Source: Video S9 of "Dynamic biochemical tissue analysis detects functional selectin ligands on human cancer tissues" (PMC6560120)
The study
The authors perfuse microspheres coated with a selectin or an antibody ("DBTA probes") over fixed human tissue sections in a parallel plate flow chamber. They ask whether molecules on the tissue can bind the coating under a defined wall shear stress, and compare this with ordinary static immunostaining.

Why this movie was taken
Here the probes carry HECA-452, a rat IgM antibody that recognises mainly the sugar structures sialyl Lewis X and sialyl Lewis A. The tissue is a formalin-fixed, paraffin-embedded section of signet ring cell colon carcinoma from a 22-year-old patient; there are no living cells. Single panel, transmitted-light greyscale, no fluorescent marker. Probes are polystyrene spheres of mean diameter 10 µm and appear as dark circles over the tissue. For the matching figure, probes were perfused at 250,000 per mL and 0.50 dyne/cm². Videos for counting were captured at 10 frames per second, but the timing of this file is not stated. No clock or scale bar is visible in the two frames checked; flow direction is not stated.

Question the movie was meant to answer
How do HECA-452-coated probes behave on this tissue under flow, and where, if anywhere, do they interact with it?

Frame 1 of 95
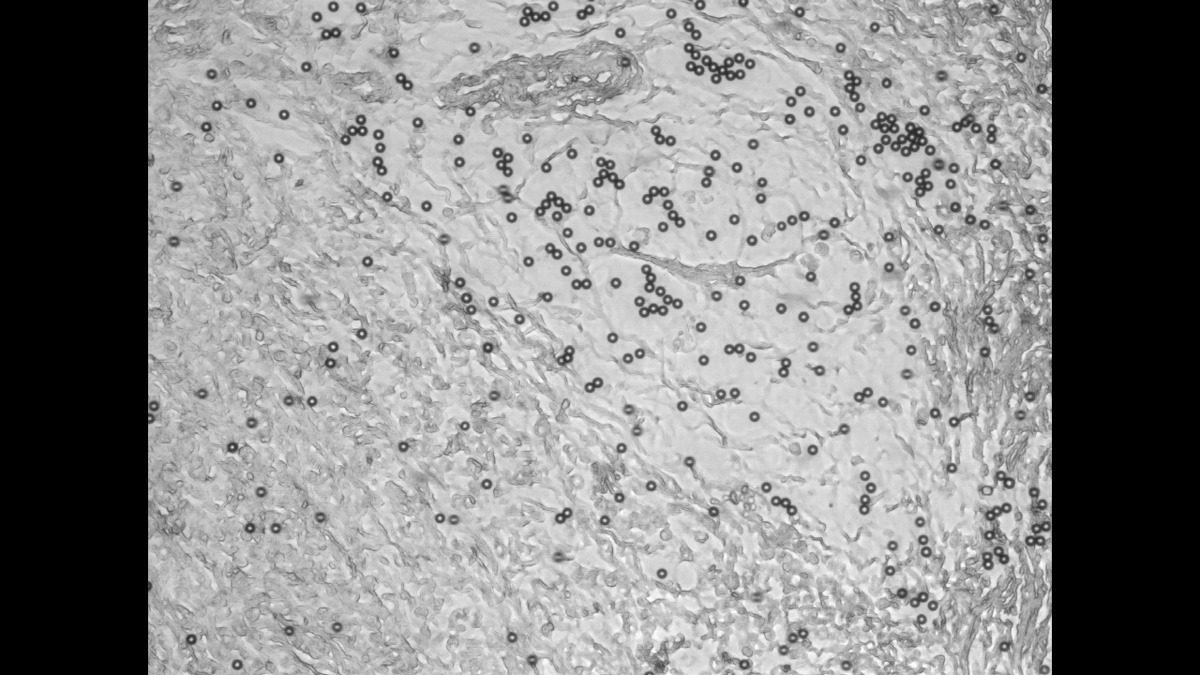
The system is a fixed carcinoma whose preserved sugars can still act as ligands. In other work, signet ring cells fill with mucin and may release it into pools, and mucins can carry sialyl Lewis X and A. In living tumours, such sugars on cell-surface proteins or lipids can let circulating cancer cells tether to endothelial selectins. Here HECA-452 on the probes stands in for the receptor: flow delivers each probe, shear drags it along, and it slows or stops only if enough antibody-sugar bonds form before it is carried past. Unlike static staining, this tests whether bonds form quickly and hold under load.

The section contains a pale, cell-poor region crossed by thin strands, probably extracellular mucin, bordered by fibrous stroma and densely cellular tissue. Many probes are already present, so perfusion began earlier. They are numerous, often clustered, over the pale region and parts of the adjoining stroma, and sparser over the cellular tissue on the opposite side. Most are sharp rings, consistent with slow or arrested probes; a few look doubled or striped, as interlaced video would render faster ones. This patchiness suggests local capture, but one frame cannot separate binding from settling, trapping or passage, nor identify the ligand.

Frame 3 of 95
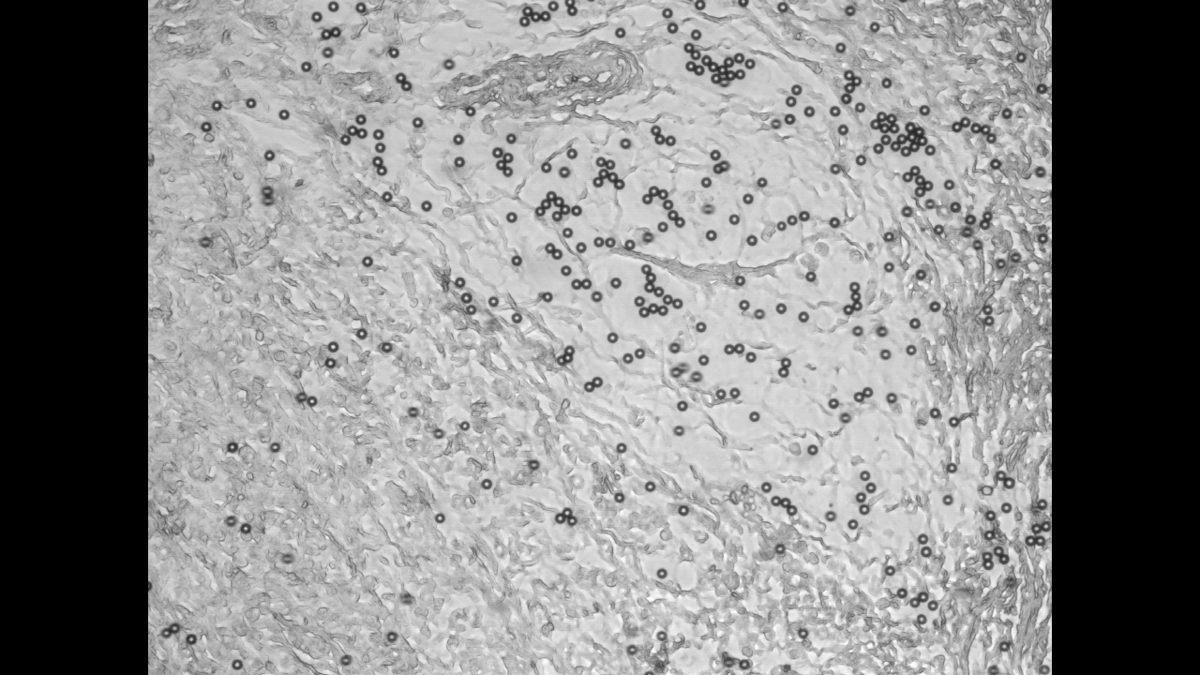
The probes now separate into three behaviours: firm arrest, slow rolling-like travel and faster passage. Flow carries them from the fibrous stroma across the mucin-like region toward the sparsely covered cellular tissue. Most clustered probes in the pale region and adjoining stroma keep their exact positions while neighbours move past, so the tissue is holding them against the drag. A few in the pale region creep downstream by about half a diameter per frame, as expected if bonds break at the rear while new ones form ahead, although surface friction could also slow them.

Over the cellular tissue, several probes travel about five to eight diameters per frame without stopping, so its sparse coverage isn't simply lack of delivery. A few others stay put there, so capture is reduced, not absent. Some of these travelling probes looked sharp before, so sharpness alone did not show arrest. Regional differences in accessible HECA-452 sugars probably contribute, but nonspecific sticking remains possible.

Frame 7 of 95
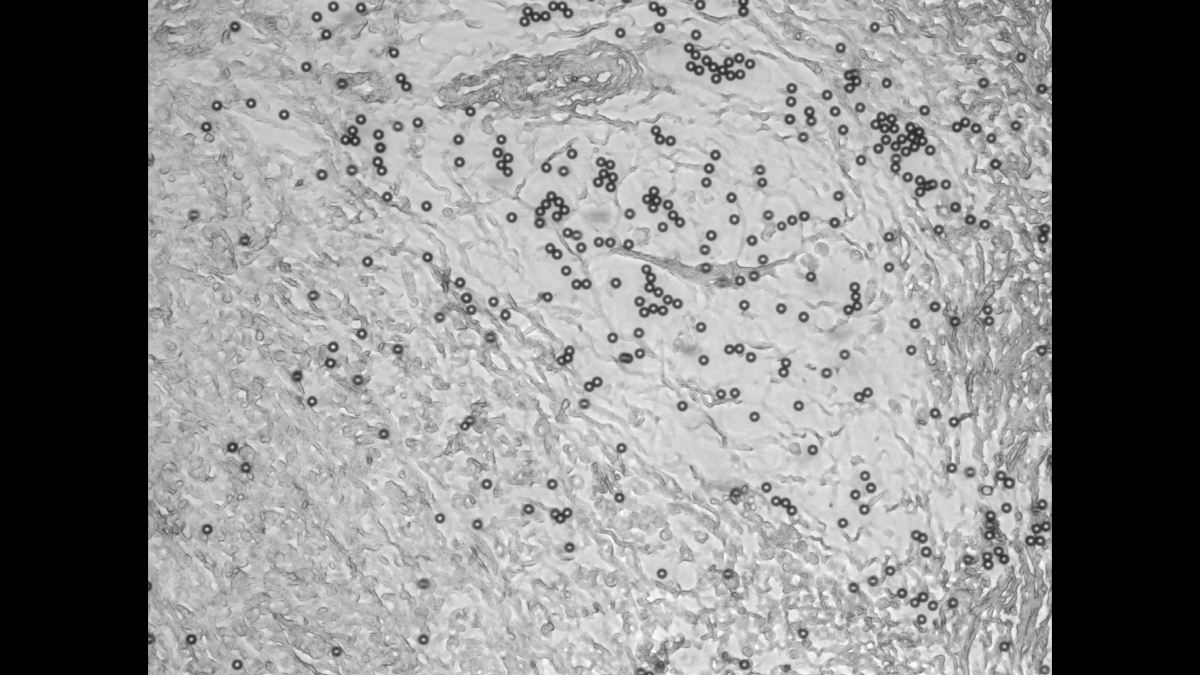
The mucin-like region keeps holding its captured probes while a second population creeps and a third flows through, so coverage hardly changes although its mobile members are replaced. Nearly all the clustered probes there and in the adjoining stroma have withstood steady drag without shifting. Between them, one probe moves downstream about 0.3 to 0.5 diameters in every frame, and another appears to drop from more than a diameter per frame to about a third as it crosses the region. Sustained creep beside motionless neighbours under similar shear suggests different numbers or strengths of contacts. HECA-452 is a multivalent IgM, so dense sugars could lock a probe through many weak bonds, while sparser sugars let bonds turn over; friction remains possible, since rotation cannot be seen.

Over the cellular tissue, the few held probes stay put, while a probe beside one of them leaves at about five diameters per frame. This strengthens the case for local differences in capture, without proving sugar specificity.

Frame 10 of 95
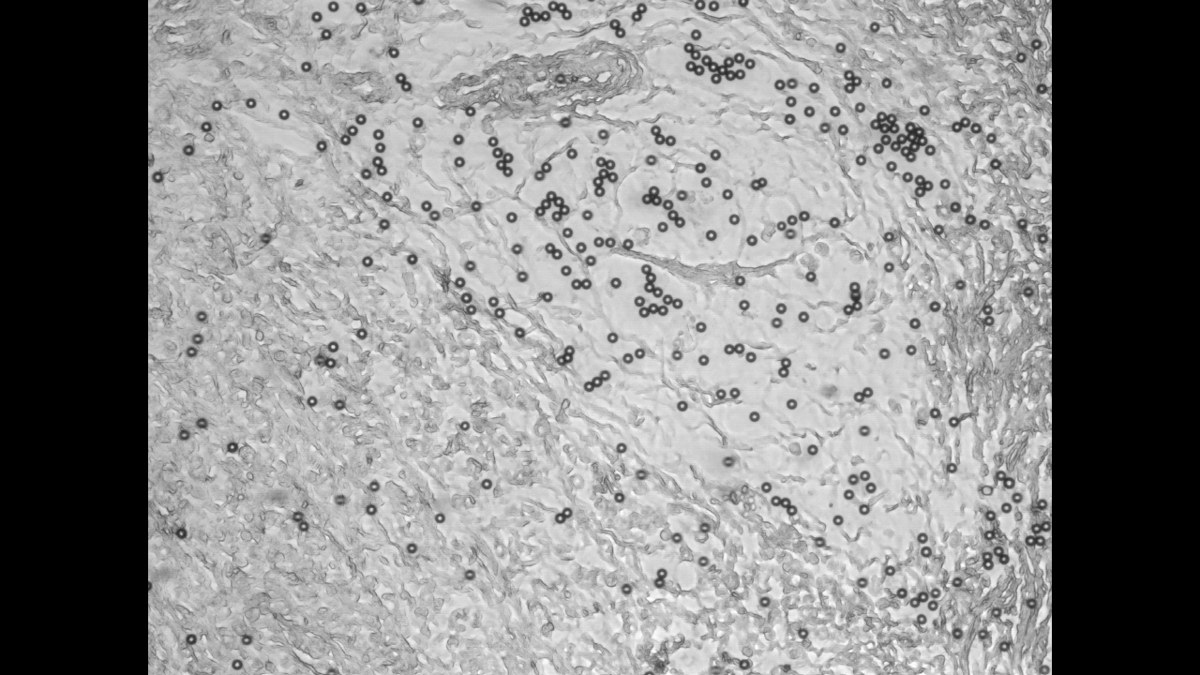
The mucin-like region shows a graded grip: beside firmly held probes, at least three others creep downstream the whole time, covering roughly 0.4, 0.7 and 0.9 of a diameter over three frames. One advances unevenly, which fits small, changing sets of antibody-sugar bonds breaking and re-forming, although rough tissue could also cause it.

Proximity to captured probes is not enough for capture. A probe that had just reached the lower edge of a held cluster is gone one frame later, while its neighbours stay put. Along the fibrous strand crossing the mucin, several probes clear and only one remains. This argues against clusters growing simply because probes stick to each other, and suggests that the tissue beneath sets retention.

The cellular tissue keeps isolated held probes while others cross by several diameters per frame, so the regional contrast persists; its molecular specificity remains untested without a control.

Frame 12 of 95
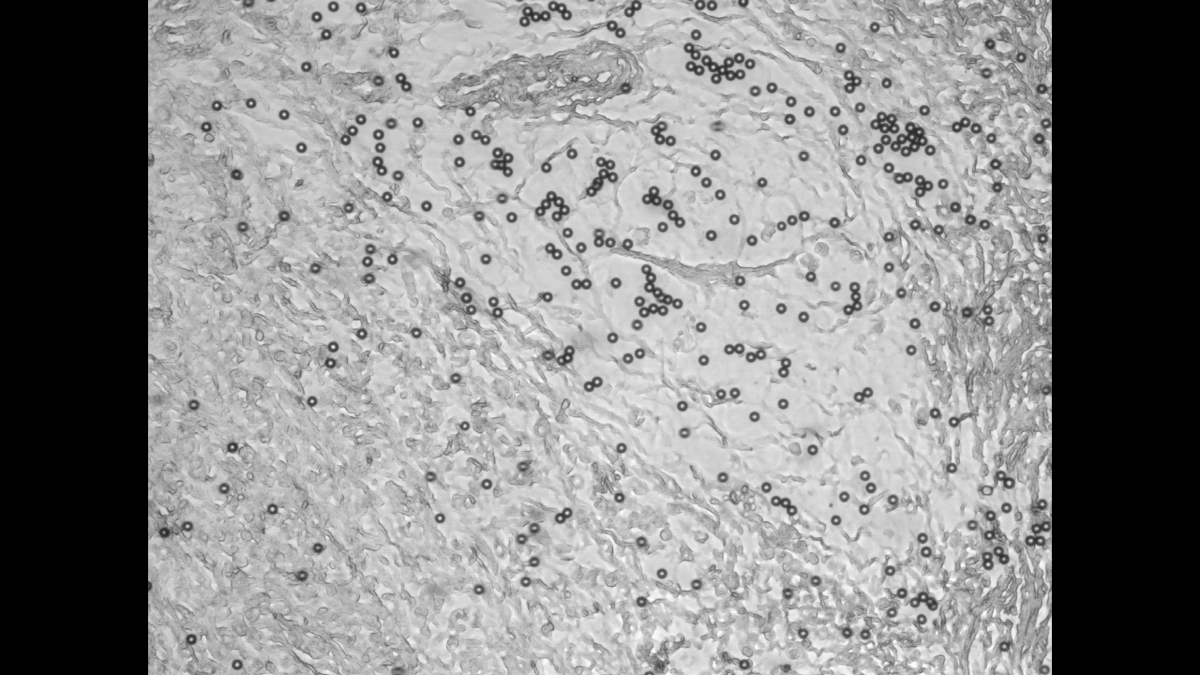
The boundary between the mucin-like region and the cellular tissue shows that transport and grip can separate within a short distance. One probe advances along this edge at about one diameter per frame, while others over the adjoining cellular tissue move four to six. The slower probe is probably held back by antibody-sugar bonds that keep breaking and re-forming, though friction or surface relief could contribute.

The cellular tissue still holds at least eight isolated probes without visible movement, so its capture sites are more numerous than "a few" suggested, but remain scattered. Two apparently touching probes there separate within one frame as they travel on, one faster than the other, so contact between probes need not mean attachment.

The mucin-like region keeps nearly all its clusters. One lone probe creeps about 0.7 diameters over two frames, whereas another apparently crosses at about eight diameters per frame. Even here, delivery does not guarantee capture: the probe must probably come close enough to accessible ligand.

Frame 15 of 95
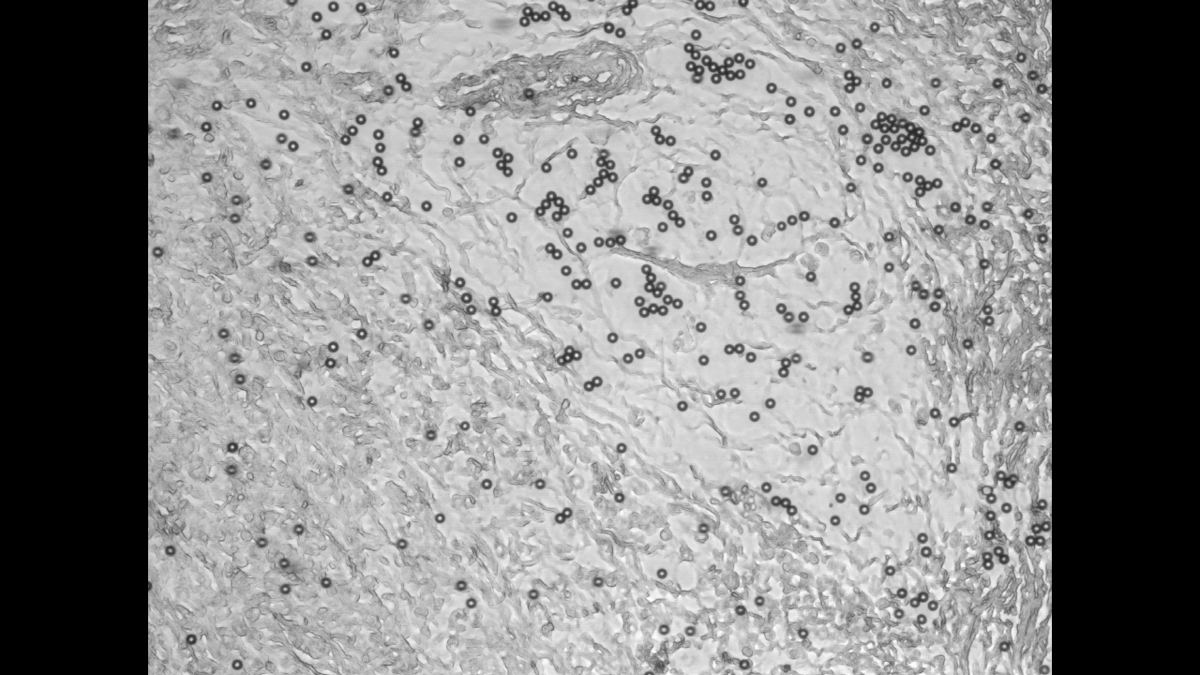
The cellular tissue lets most arriving probes pass without measurable braking. Four probes cross it side by side for three frames, each at its own nearly constant speed of about 6.5 to 8.5 diameters per frame. Two pass within about a diameter of a firmly held probe and do not slow. Steady speed argues against repeated, lasting tethers; the differences between probes probably reflect their height in the shear gradient. The scattered held probes do not shift, so capture here remains sparse and local.

At the border with the mucin-like region, one probe behaves differently. It slows from about 0.9 to 0.5 to 0.4 of a diameter per frame and nearly reaches a held probe. Accumulating antibody-sugar bonds could produce this braking, but flow shielding or obstruction by that neighbour could too. Within the mucin, at least three probes creep about 0.8 to 1.3 diameters over the interval while most clusters hold, so graded retention persists.

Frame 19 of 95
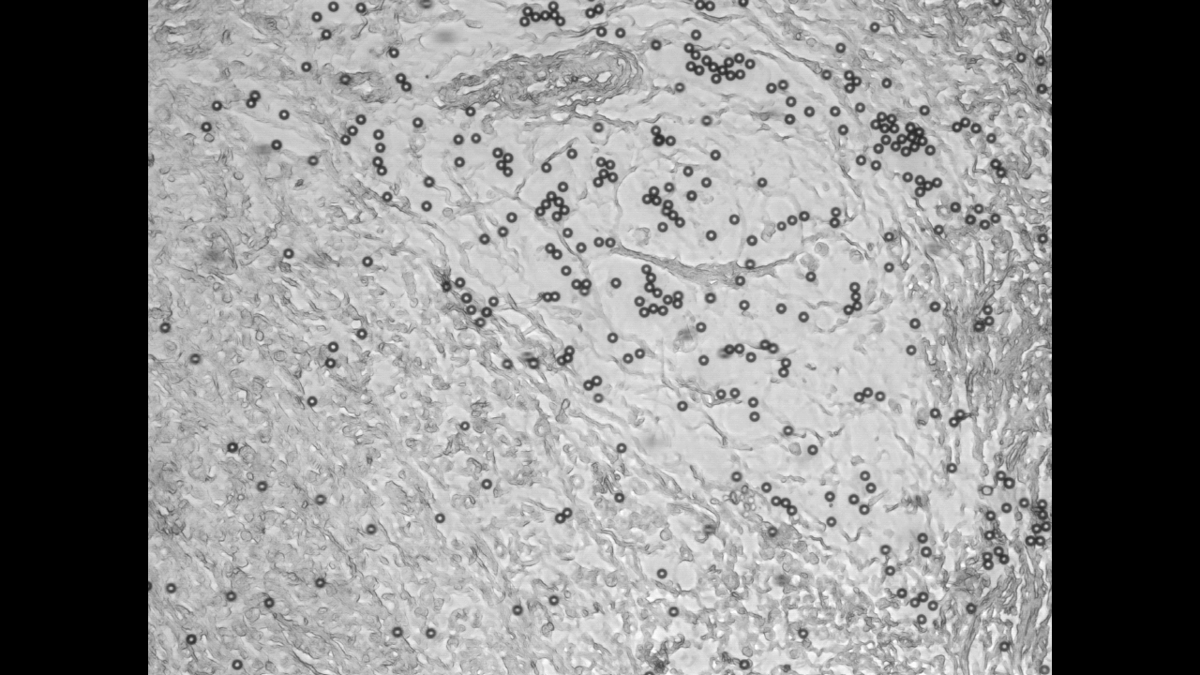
The mucin-like region now shows its grip working in a stop-and-go fashion. Above the fibrous strand, one probe advances about 0.5, then 0.3 of a diameter per frame, shows no visible movement for a frame, then jumps about 0.8, while its held neighbours stay put and others stream past. With drag apparently continuing, the pause probably marks a brief strengthening of its antibody-sugar contacts and the jump their partial failure, although a rough spot in the tissue could do the same.

Most captured clusters still hold, so turnover is confined to weakly attached and passing probes. A probe lying between two held ones below the strand is gone a frame later, and neither neighbour shifts.

At the border, the probe beside an isolated held one, probably the one braking earlier, has left. Its slowing was therefore not the start of stable capture. The cellular tissue keeps about a dozen held probes, again more than counted before but still scattered.

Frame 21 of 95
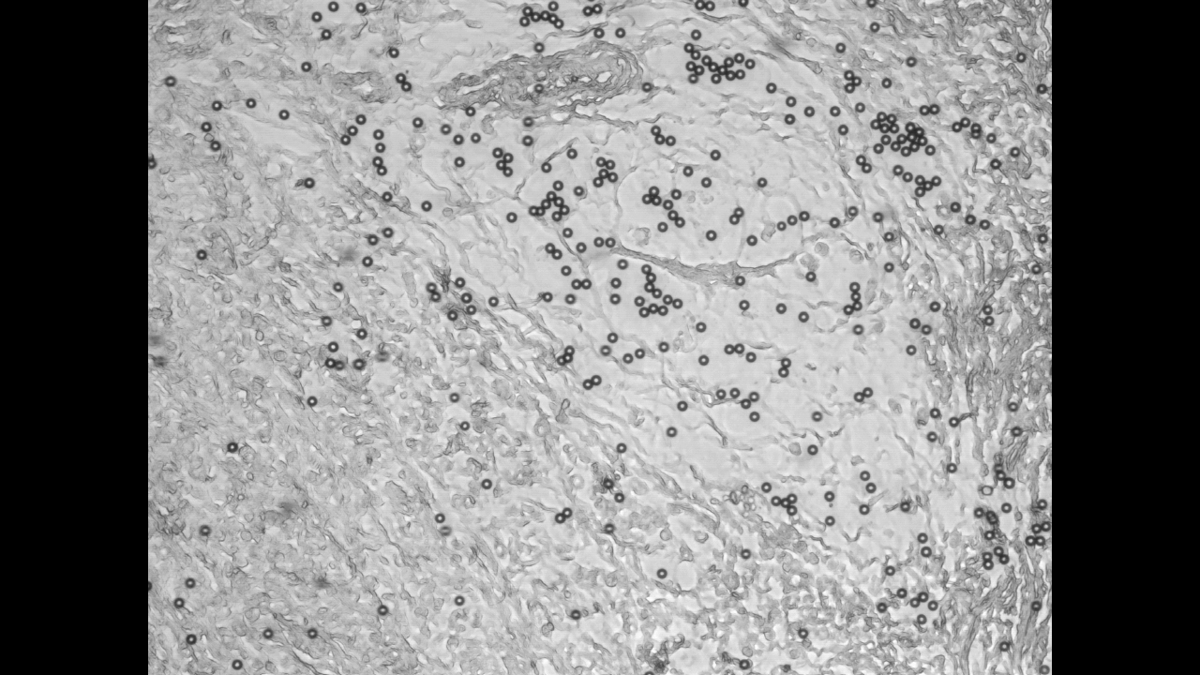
The mucin-like region now shows that probes carried over occupied tissue need not engage it. Below the fibrous strand, two probes cross the held cluster at a nearly constant five diameters per frame, each briefly overlapping cluster members without braking or visibly displacing them. Another travels more than eight diameters per frame and passes a held pair on the same line. Overlap suggests that such probes ride above the held layer, in faster flow, where HECA-452 cannot reach the tissue sugars; this also weighs against probe-to-probe sticking.

Nearer the surface, grip is still graded. Beside the cluster above the strand, one probe apparently slows from about 1.4 diameters in one frame to 0.2 or less in the next, consistent with new antibody-sugar bonds accumulating, though a neighbour or rough tissue could obstruct it. Another creeps about 0.5, then 0.2 diameters. One touching neighbour leaves a held pair without shifting its partner. Most clusters and scattered probes on the cellular tissue remain fixed.

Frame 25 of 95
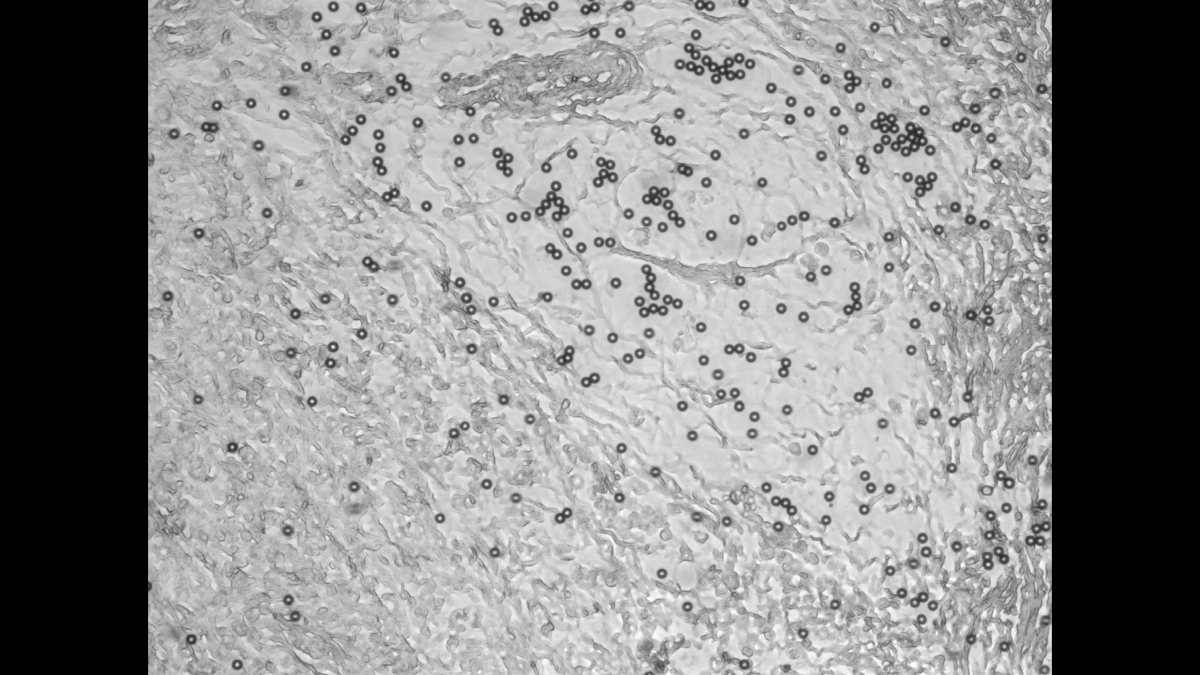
The cellular tissue keeps its scattered catch while free probes pass directly over it. One probe crosses almost exactly above a held one, then continues at about six diameters per frame; the held probe does not shift, and six others nearby also stay put. This strengthens the view that passing probes can ride above the captured layer, out of reach of tissue sugars, and that antibody-coated probes do not readily stick to each other.

At the mucin border, two probes following the same path in turn occupy nearly the same spot beside a held probe. Both travel on at about five to six and a half diameters per frame, so neither stopped; one simply replaced the other.

Both speed up by about a quarter as they leave the mucin-like region. This is not a general release from tethering, because the other free probes crossing the same border keep, on average, the speed they arrived with. Local surface relief or a small rise in the shear gradient is more likely. Passing probes therefore seem largely untouched by the mucin-like region's ligands, while most of its clusters remain fixed, so firm retention persists.

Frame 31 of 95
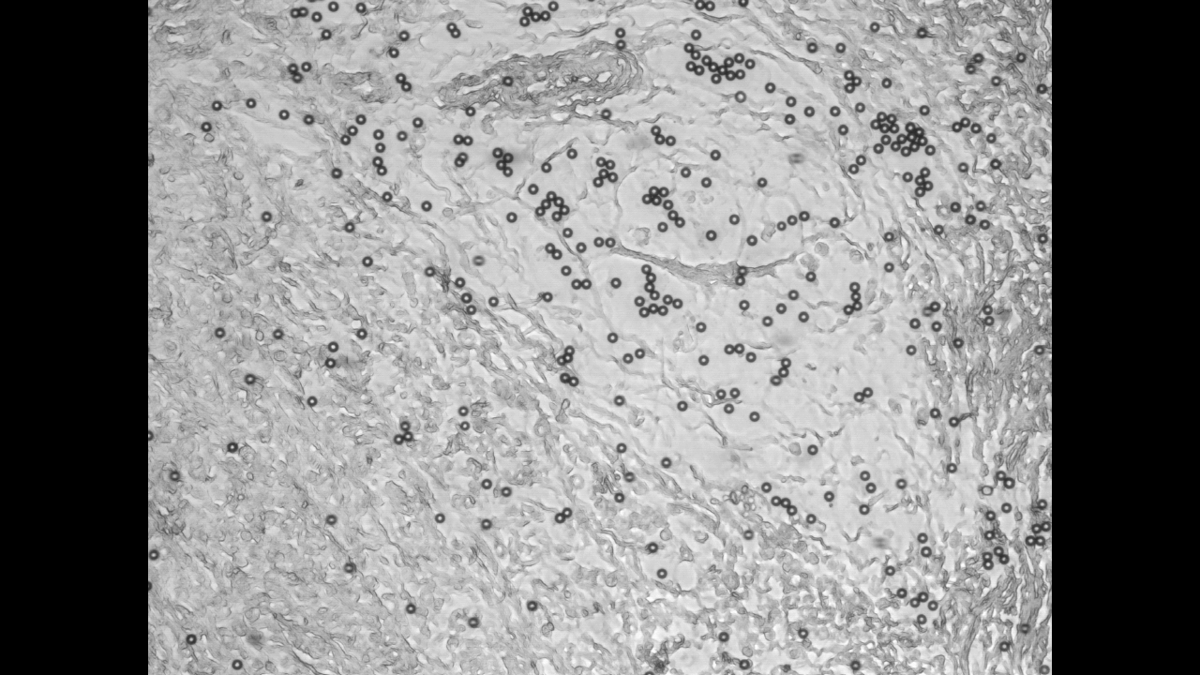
The cellular tissue shows that probes can gather without being captured. Three travel along neighbouring paths at nearly constant speeds of about 5, 6 and 8 diameters per frame, and the faster ones catch up until all three resemble a small cluster. None brakes, and the fastest passes over a held probe that stays put. The grouping therefore reflects different speeds, probably set by height in the shear gradient, not shared ligand.

At the mucin border, by contrast, the tissue gives up a touching pair that it had held since the first frame. The pair drifts by about half a diameter, mostly after frame 20, then tilts and ends about two diameters downstream, its upstream member swung around to the front. Antibody-sugar bonds probably anchored it until slow bond loss let drag pivot it free, though rough tissue could supply the pivot. The two probes move together, which suggests some adhesion between them and tempers the earlier view that probes do not stick to each other.

Most mucin clusters and scattered held probes remain fixed, so firm retention persists, but this release shows that even a long hold can fail.

